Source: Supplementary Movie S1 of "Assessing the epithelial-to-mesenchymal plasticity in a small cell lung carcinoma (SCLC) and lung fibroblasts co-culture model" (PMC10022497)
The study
The authors grow human H69 small cell lung carcinoma cells with CCD8 normal human lung fibroblasts, either mixed together or separated by a porous insert, and compare gene expression in the cells. H69 normally grow in suspension as floating clusters; CCD8 are adherent.

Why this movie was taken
To watch the two cell types in the mixed culture. Before co-culture H69 were labelled with PKH26 (red) and CCD8 with PKH67 (green); colour marks cell type only. Fibroblasts were seeded 24 h before H69 were added, at a stated fibroblast:cancer cell ratio of 1:6. Single panel, phase contrast overlaid with red and green fluorescence, IncuCyte ZOOM, one image per hour. The text says 72 h, but the printed clock runs from day 0, 0:00 to day 3, 21:00 (93 h). No scale bar is visible.

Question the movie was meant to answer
How do the cancer cells and fibroblasts behave relative to each other over time when grown in the same dish?

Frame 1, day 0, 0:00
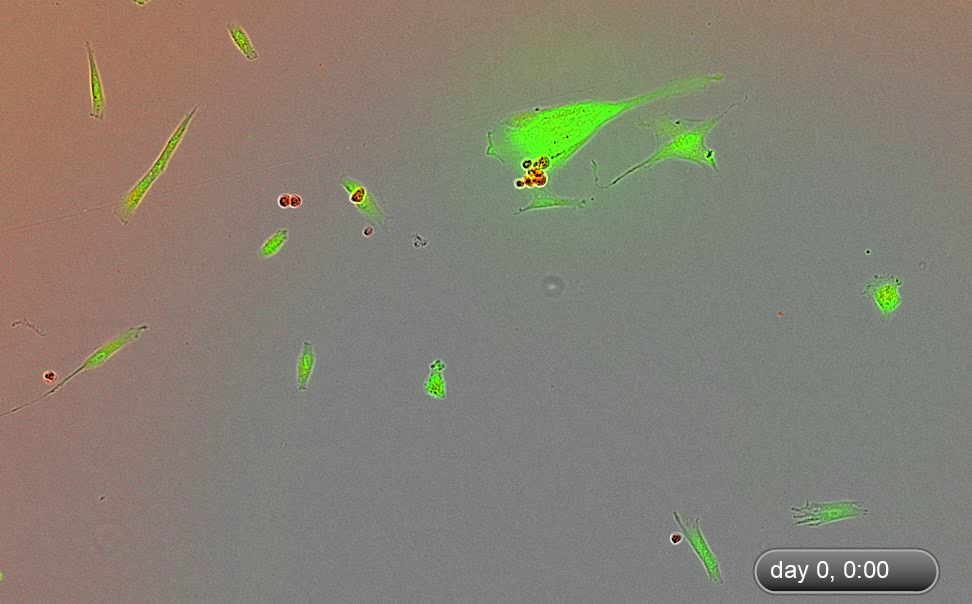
Two lung cell types with opposite relationships to the substrate share this dish. CCD8 fibroblasts normally grip it through integrin adhesions, pull with actin stress fibres and crawl; H69 cells, a neuroendocrine-type SCLC line, adhere poorly and hold to one another as floating clusters. PKH67 (CCD8) and PKH26 (H69) are lipid dyes inserted into the membrane, so they report origin, not cell state; division dilutes them, and they can pass between cells in membrane fragments. The experiment asks whether H69 cells stay apart, gather on fibroblasts or change their attachment, and whether the fibroblasts respond.

After their 24 h head start, the CCD8 cells are attached and mostly spindle-shaped, some with long tails that suggest migration, but they are sparse and rarely touch. One is exceptionally large and spread, possibly an aged or polyploid cell. The H69 cells are round and refractile, with no sign of spreading: singles, a pair, one overlying a fibroblast, and a small cluster against the giant cell. Whether these contacts are adhesion or chance settling cannot be told yet. I count roughly as many H69 as CCD8 cells, well short of 6:1, so many H69 cells may be floating out of focus or lie elsewhere.

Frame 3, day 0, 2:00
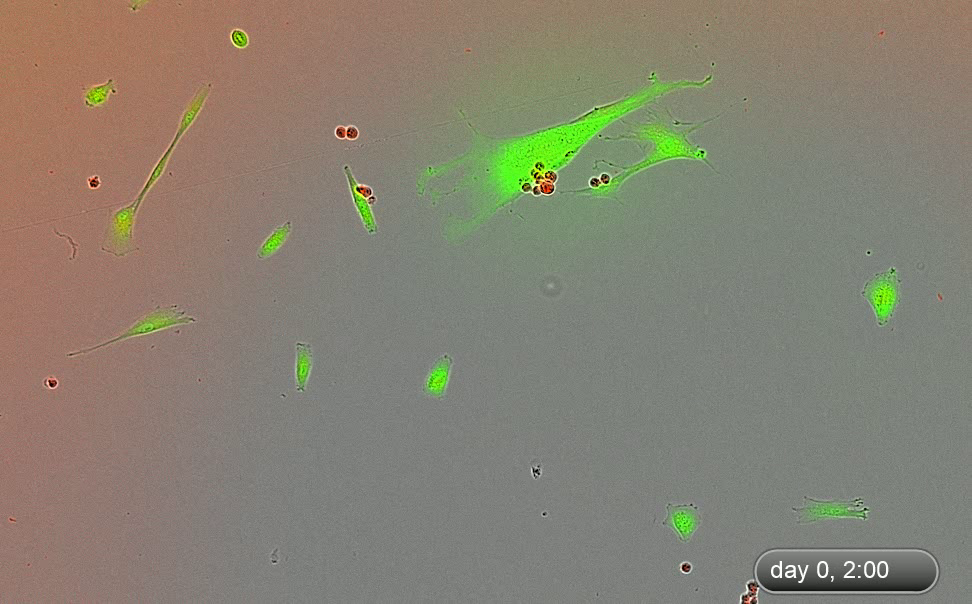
The fibroblasts are crawling, and some of the H69 cells resting on them now behave as attached cargo. The giant CCD8 cell pushes a thin sheet out opposite its long tail, which then resolves into separate protrusions, probably actin-driven. One fibroblast pulls in its tail behind a broad front, while a long spindle draws out into three bodies joined by thin waists, so it is a row of end-to-end fibroblasts rather than one stretched cell.

The H69 cluster stays on the giant cell, stretches as a chain onto the small neighbouring fibroblast, and then a pair appears on processes there. Moving fibroblasts may have pulled the cluster apart, although hourly images cannot prove the pair's origin. An H69 cell also stays with its reshaping fibroblast, whereas a free pair drifts, favouring adhesion over chance settling. H69 cells remain round.

Two fibroblasts have rounded up in turn into spheres crossed by a bar, as a metaphase cell would look. The first re-spreads within an hour as one visible ruffled body, so either mitosis with overlapping daughters or temporary detachment would fit.

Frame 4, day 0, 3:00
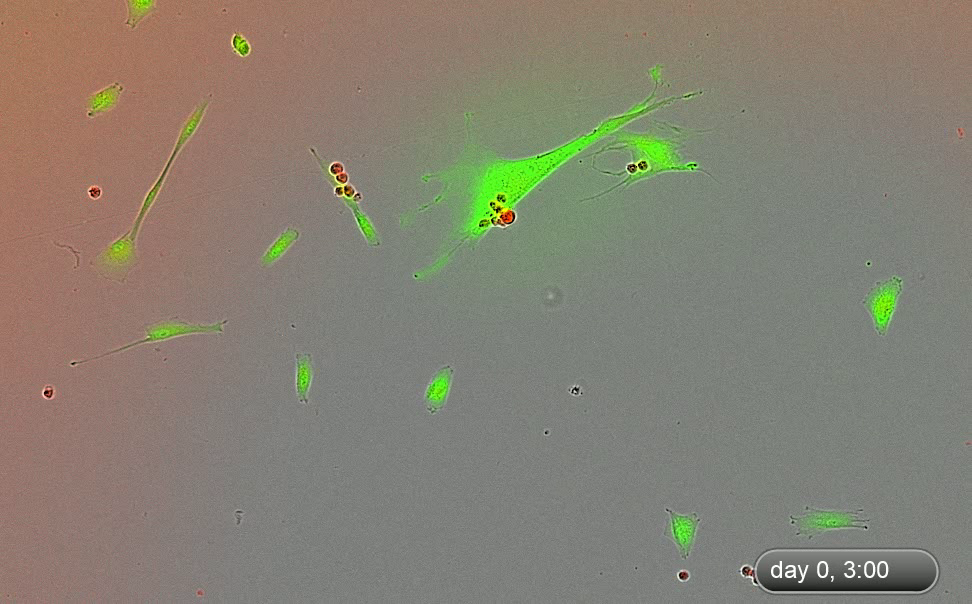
The fibroblasts are collecting and repositioning H69 cells. On the spindle-shaped CCD8 cell that already carried H69 cells, about five now line up along a lengthening, thinned body, and the free pair beside it is gone. That pair has probably been captured, perhaps by the fibroblast's advancing process and then by H69–H69 adhesion, though drift could have delivered it.

The giant fibroblast draws its body forward, narrowing it, while its trailing end splits and its front thins into separate processes. Its H69 cluster moves forward with the body, as attached cargo would. On the neighbour, the H69 pair travels from the processes to near the cell body; retraction or rearward actin flow, coupled through adhesions, could produce this. By contrast, isolated H69 cells barely move, so I see little sign of active H69 migration.

The second rounded fibroblast has become two-lobed, which makes cytokinesis more likely than temporary detachment; two re-spreading daughters would confirm it.

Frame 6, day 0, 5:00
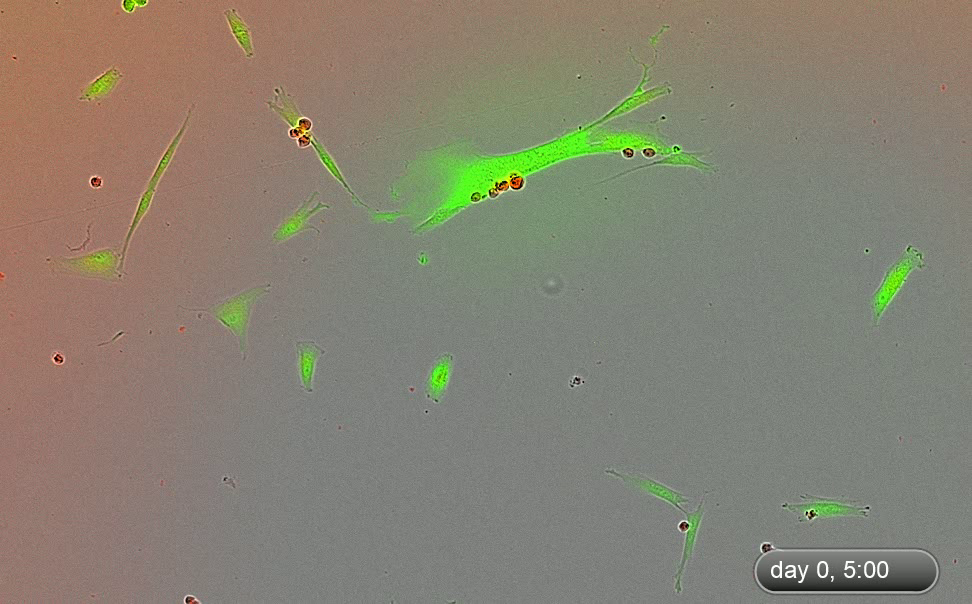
The fibroblasts are capturing H69 cells by reaching out and drawing them in. The CCD8 cell near the clock extends a process to a solitary H69 cell, which then travels along it toward the cell body; retraction or rearward actin flow coupled to adhesion would do this. Its neighbour also gains a small round cell, perhaps from the nearby pair.

The spindle-shaped carrier broadens at its opposite end and trails a tail that reaches the giant cell, while its H69 chain compacts and rides toward the new front, so H69–H69 adhesion probably persists. The giant fibroblast pulls in a process, leaving a membrane fragment, and overlaps its neighbour. Another fibroblast collapses its long tail within an hour, then re-spreads with several corners.

The two-lobed cell has re-spread as what looks like one spindle; this neither confirms nor excludes cytokinesis, since fresh daughters can lie overlapped. The lowest of the end-to-end fibroblasts turns and spreads away from the other two. Two fibroblasts also appear where the first capturing cell stood; division or arrival is unresolved.

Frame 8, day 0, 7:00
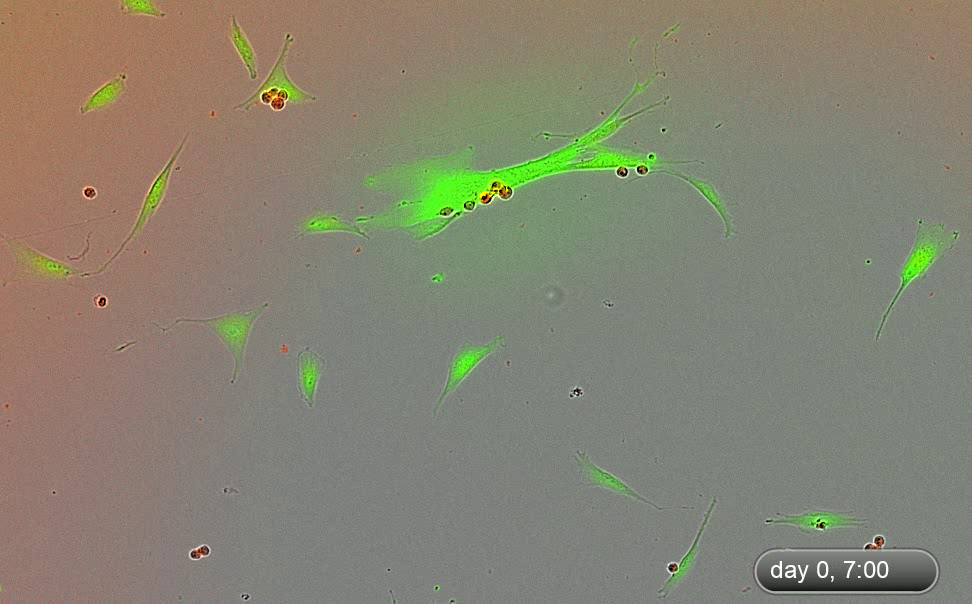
The fibroblasts are repolarising and carrying attached H69 cells along. The spindle-shaped carrier's tail lets go of the giant cell and is pulled in within an hour; the carrier then re-spreads with three corners while its H69 cluster stays on its body, so this attachment survives a full change of shape. Tail release probably combines adhesion loss with myosin contraction.

On the giant cell, the H69 chain loosens as its foremost members move further toward the broad front. The fibroblast surface may be carrying them at different speeds, straining H69–H69 adhesion. At the other end, a slender fibroblast crawls away while the H69 pair stays with the giant's branch, so that departing cell is not its main carrier. Touching fibroblasts elsewhere draw apart until only a thread joins them, perhaps by contact inhibition of locomotion.

One free H69 cell, still until 5:00, now leaves its place and covers five to six of its own diameters in two hours, while another solitary cell nearby stays put. Its roundness suggests drift after letting go, though slow crawling is not excluded.

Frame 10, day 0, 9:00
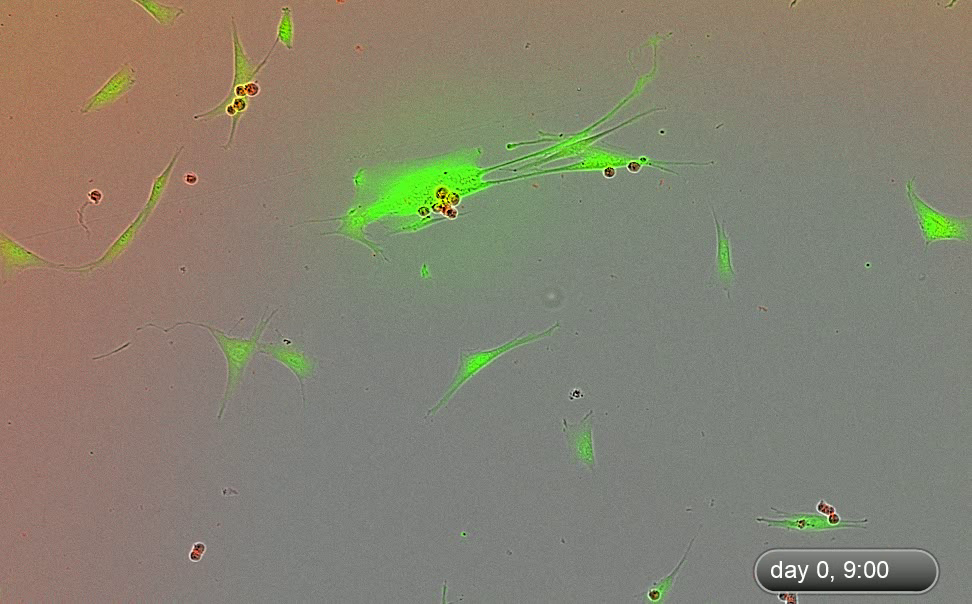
The giant CCD8 fibroblast is translocating: its thick rear trunk, still intact at 8:00, drains forward by 9:00, leaving thin strands. Myosin contraction pulling the cell body in while rear adhesions hold as retraction fibres would explain this abrupt step. Its trailing H69 cells move forward more than the leading ones, so the chain closes into a clump; the earlier loosening was reversible. The withdrawal exposes a separate fibroblast carrying the H69 pair, so the pair probably sits on that cell rather than the giant's branch.

The fibroblast by the clock captures more H69 cells: they touch its tip at 8:00 and lie over its body an hour later. This fibroblast barely shifts, which favours transport along its surface.

At the first carrier, a neighbouring fibroblast arrives and crosses beneath the H69 cluster. One fibroblast then leaves, trailing a tail, while the cluster stays with the other: possibly a handover. The free H69 cell that set off earlier keeps the same heading for about ten more of its diameters across open dish, toward this carrier, while another solitary cell stays still. Drift of a loosened cell is likely, but active crawling cannot be ruled out.

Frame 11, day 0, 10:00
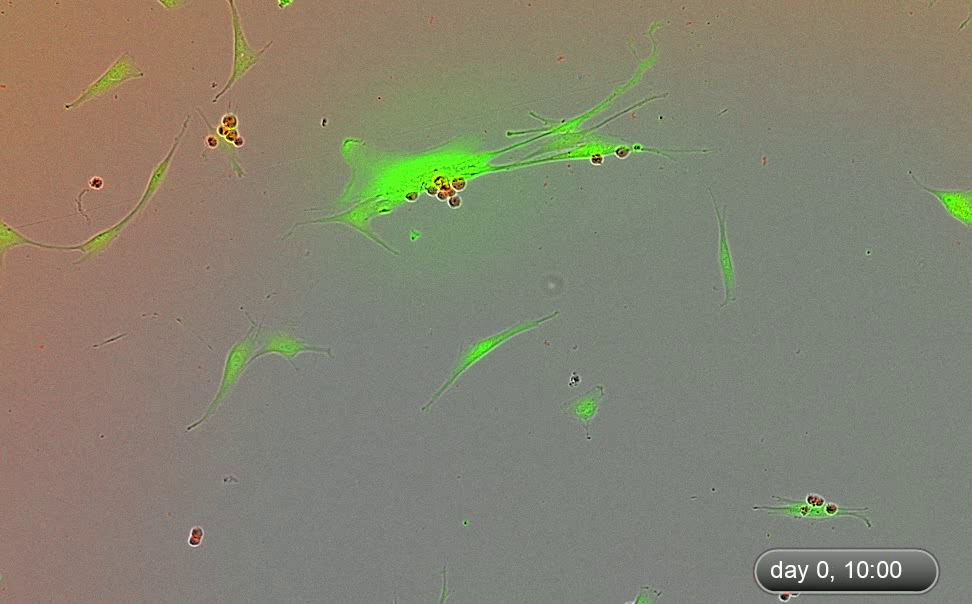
Two fibroblasts that had overlapped beneath the first H69 cluster probably separate, and the cluster leaves with one of them. At 9:00 they looked like a single carrier. Now a bare spindle-shaped CCD8 cell lies apart from a small, thinly spread one bearing about five H69 cells, which have moved with it as a group. This supports a handover, though division or fragmentation of the carrier is not excluded. The free H69 cell that had been travelling toward the carrier has vanished as a new one appears at the group's edge, so its journey probably ends in capture.

The giant fibroblast broadens its front between anchored corners, while a slender PKH67-positive process that lay beneath its H69 cells is withdrawn; whether it belonged to the giant or to the small fibroblast ahead is unclear. The H69 cells stay at the giant's margin, supporting the giant as their main carrier, and only the foremost advances slightly.

Elsewhere, a fibroblast loses its long, winding tail, leaving fragments, and extends the opposite way, suggesting repolarisation after adhesion release. The free H69 pair barely moves, again pointing to fibroblasts as the source of most transport.

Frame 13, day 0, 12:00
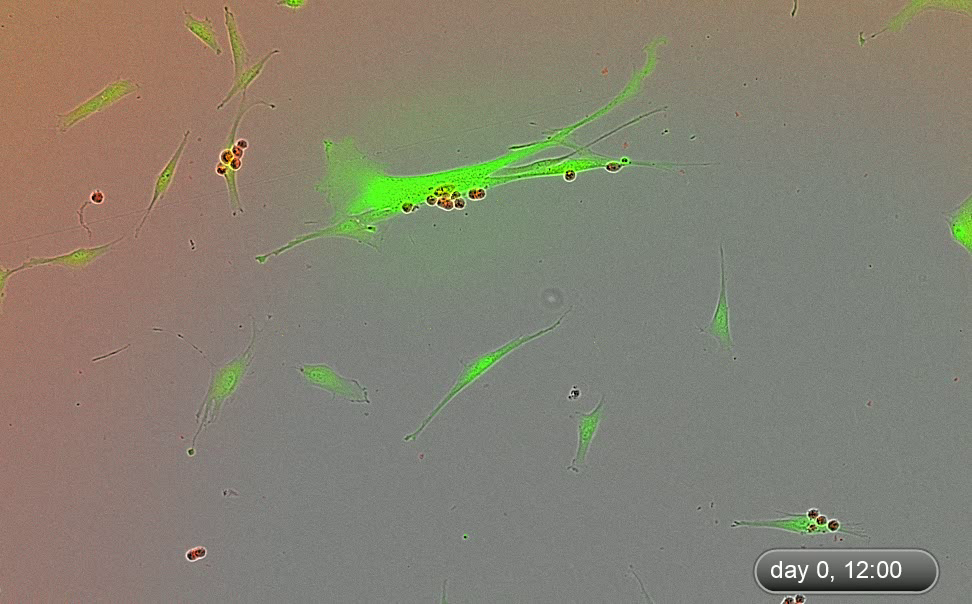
The fibroblasts keep separating and repolarising while the H69 cells stay attached. The small CCD8 carrier lengthens into a spindle, and its five or so H69 cells close into a tight clump, then spread slightly along its body, so both adhesions tolerate the strain.

On the giant cell's neighbour, the nearer H69 cell advances toward the giant faster than its partner, widening their gap; transport along the fibroblast surface would explain this. At the rear of the giant's clump an H69 doublet becomes distinct, through rearrangement, arrival or division. The small fibroblast ahead extends one process and retracts its side process, committing to one direction.

Two touching fibroblasts below part, again consistent with contact inhibition of locomotion. The bare spindle-shaped cell resolves into two fibroblasts, still joined at 12:00. It is the cell that rounded and became two-lobed at 2:00–3:00, so it most likely divided then, and its daughters lay overlapped until now. The remaining two of the early end-to-end row also separate. Allowing for a field shift, the free H69 pair merely rotates and isolated cells barely move.

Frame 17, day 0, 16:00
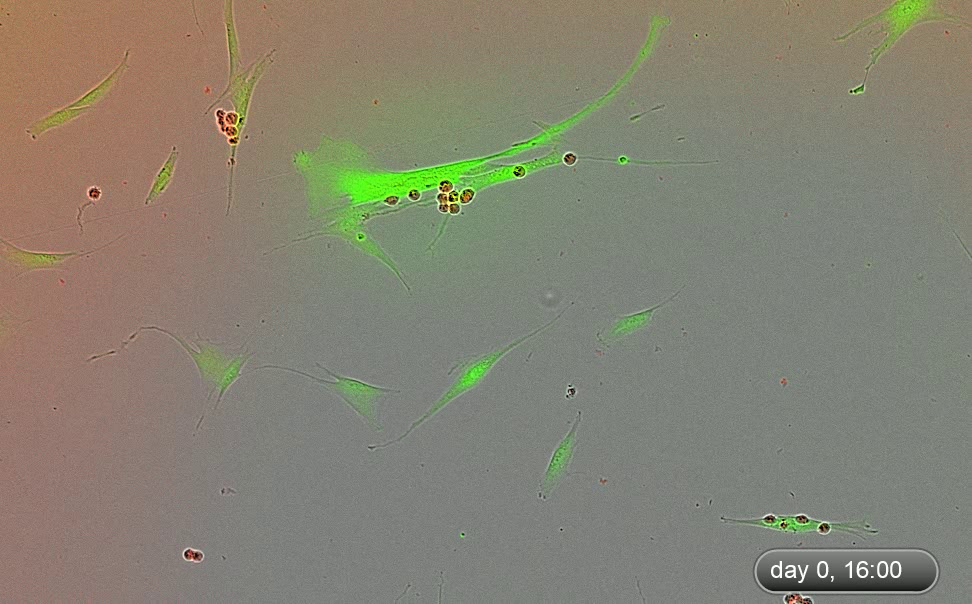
The CCD8 cells now seem to be passing H69 cells between them. The giant's neighbour slides forward along it, leaving a thin retraction fibre whose PKH67-positive bead stays put, while both its H69 cells advance by similar amounts: the moving body carries them. A new process then emerges beneath the giant's H69 clump, probably the neighbour's front. The clump bulges off the giant's margin and lags as the giant's front spreads ahead, so it may be changing carriers.

Near the clock, the H69 group spaces out along a narrowing fibroblast; H69–fibroblast attachment persists while H69–H69 contacts loosen.

Between 13:00 and 14:00 a spindle-shaped fibroblast gives way to two equal, PKH67-labelled spheres, each with a dark bar and joined by a thread, as in late cytokinesis. By 15:00 one compact, re-spread body is visible, probably both daughters overlapped. The fibroblast that rounded first, at 1:00, supports this: by 15:00–16:00 an oblique border divides it into two cells, so it too had divided.

The small fibroblast ahead of the giant had not committed to one direction: it thins its first process and extends another.

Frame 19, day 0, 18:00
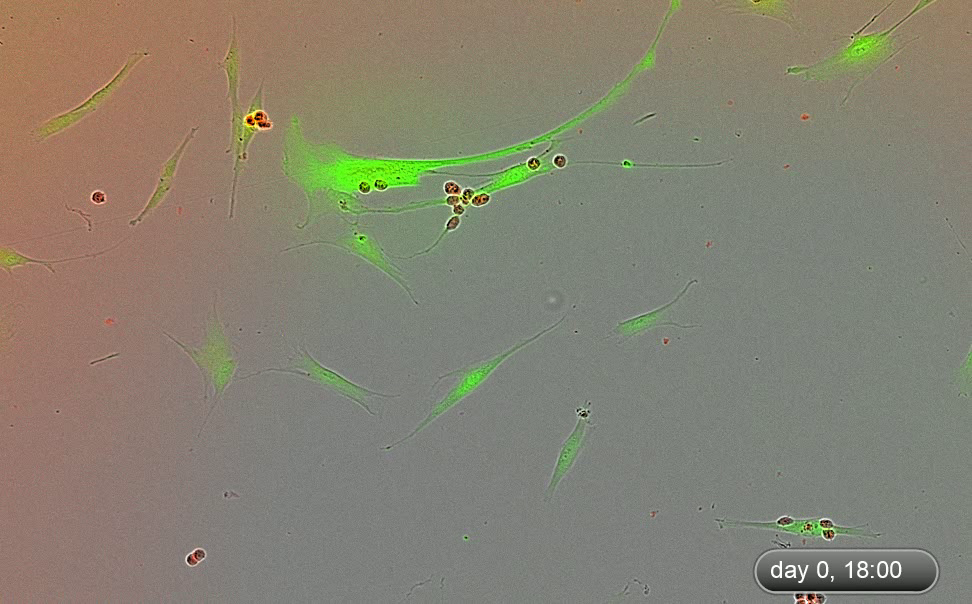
The giant CCD8 fibroblast and its neighbour divide the H69 cells between them. As the giant's thick body draws forward off a thinner trunk, its two foremost H69 cells advance onto it, while the clump stays behind with the neighbour, whose lengthening side process now carries an H69 cell. This confirms the suspected change of carrier: H69–H69 adhesion yields where two fibroblasts pull apart.

The neighbour's other two H69 cells move toward each other, so simple carriage by its body no longer explains their motion; local surface flow and tail retraction are likelier. Near the clock, H69 cells shift by different amounts along a fibroblast whose ends barely move, again favouring surface transport.

The first H69 cluster compacts abruptly by 17:00 as its fibroblast shortens, probably pulled together by contraction beneath it. Another fibroblast retracts its long tail, leaving a fragment. An unlabelled granular body, probably debris or a dead cell, ends up at a fibroblast's tip, so capture may not be specific to H69.

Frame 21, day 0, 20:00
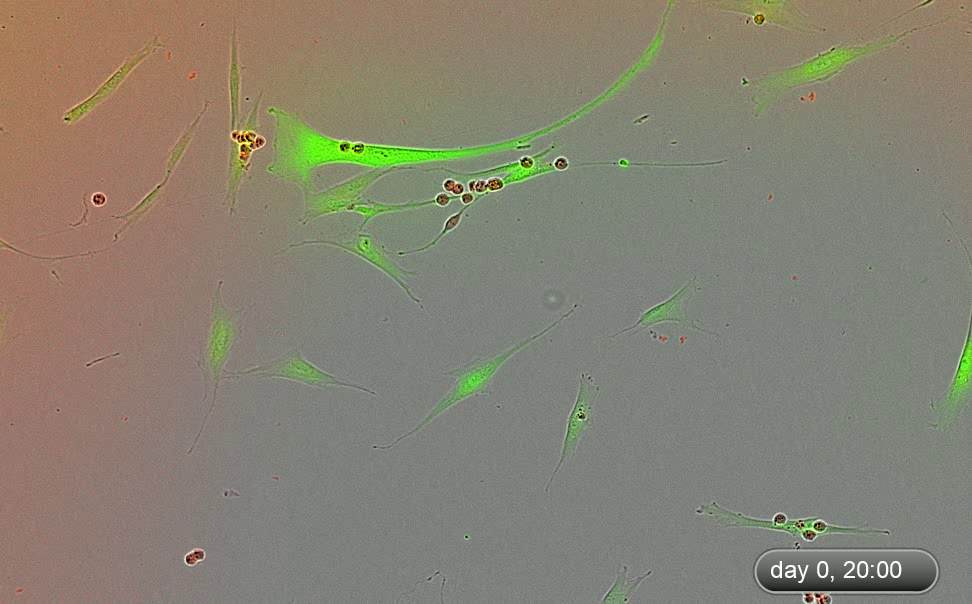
The giant CCD8 fibroblast and its neighbours keep pulling apart, each taking its own H69 cells. The giant tapers to a fan-shaped front, and its two H69 cells ride forward while staying paired. As its lower margin withdraws, a dimmer PKH67-positive sheet is left behind, so part of what I called the giant's front probably belonged to another fibroblast or to the neighbour's hidden process. Behind it, the left-behind clump opens along the neighbour's branches: H69–H69 contacts yield while attachment to the fibroblast holds. The H69 cell on the side process looks spindle-shaped, perhaps stretched along it; spreading is unproven.

The fibroblast holding the granular body extends past it by 20:00. The body itself barely moves, so its shift from tip to mid-cell needs no inward transport; some apparent H69 "transport" may likewise be fibroblasts advancing underneath.

The fibroblast that had become two thread-linked spheres at 14:00 now resolves into two spindles joined end to end by a thinning bridge. This confirms that it divided, and shows that new daughters can pass for one cell for several hours. The first H69 cluster enlarges over two adjoining fibroblasts, through arrival or unpacking.

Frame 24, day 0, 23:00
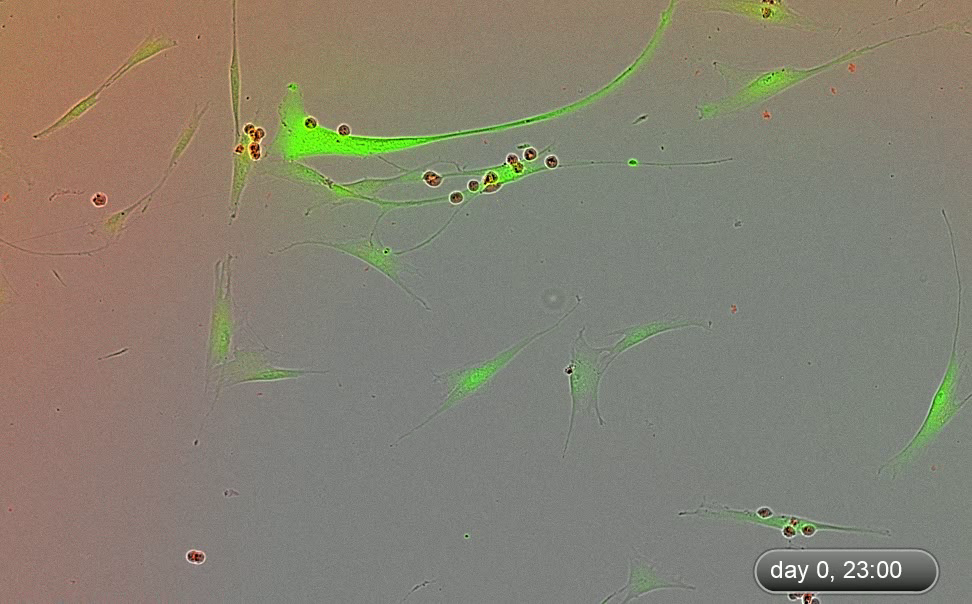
The H69 cells are moving toward fibroblast bodies, and their changes of shape look passive. On the giant's neighbour, the spindle-shaped H69 cell leaves its side process by 21:00 while the bare process persists. An extra cell appears to join the row on the main branch, where all cells are compact. It probably moved inward and rounded up, favouring stretching over lasting spreading. Members of the row then gather around the cell body, probably by surface flow. An H69 cell near the clock also flattens briefly and rounds again.

The giant's two H69 cells advance and separate although its front margin narrows and recoils slightly, so the advance does not depend on an extending edge; forward drainage of the body may carry them.

Most of the first cluster swings out beside its fibroblast at 22:00, leaving one cell behind, and returns by 23:00, as a process extending and retracting beneath it would cause.

Elsewhere, pairs of fibroblasts converge and touch, so separation is not the rule. The free H69 pair only rotates.

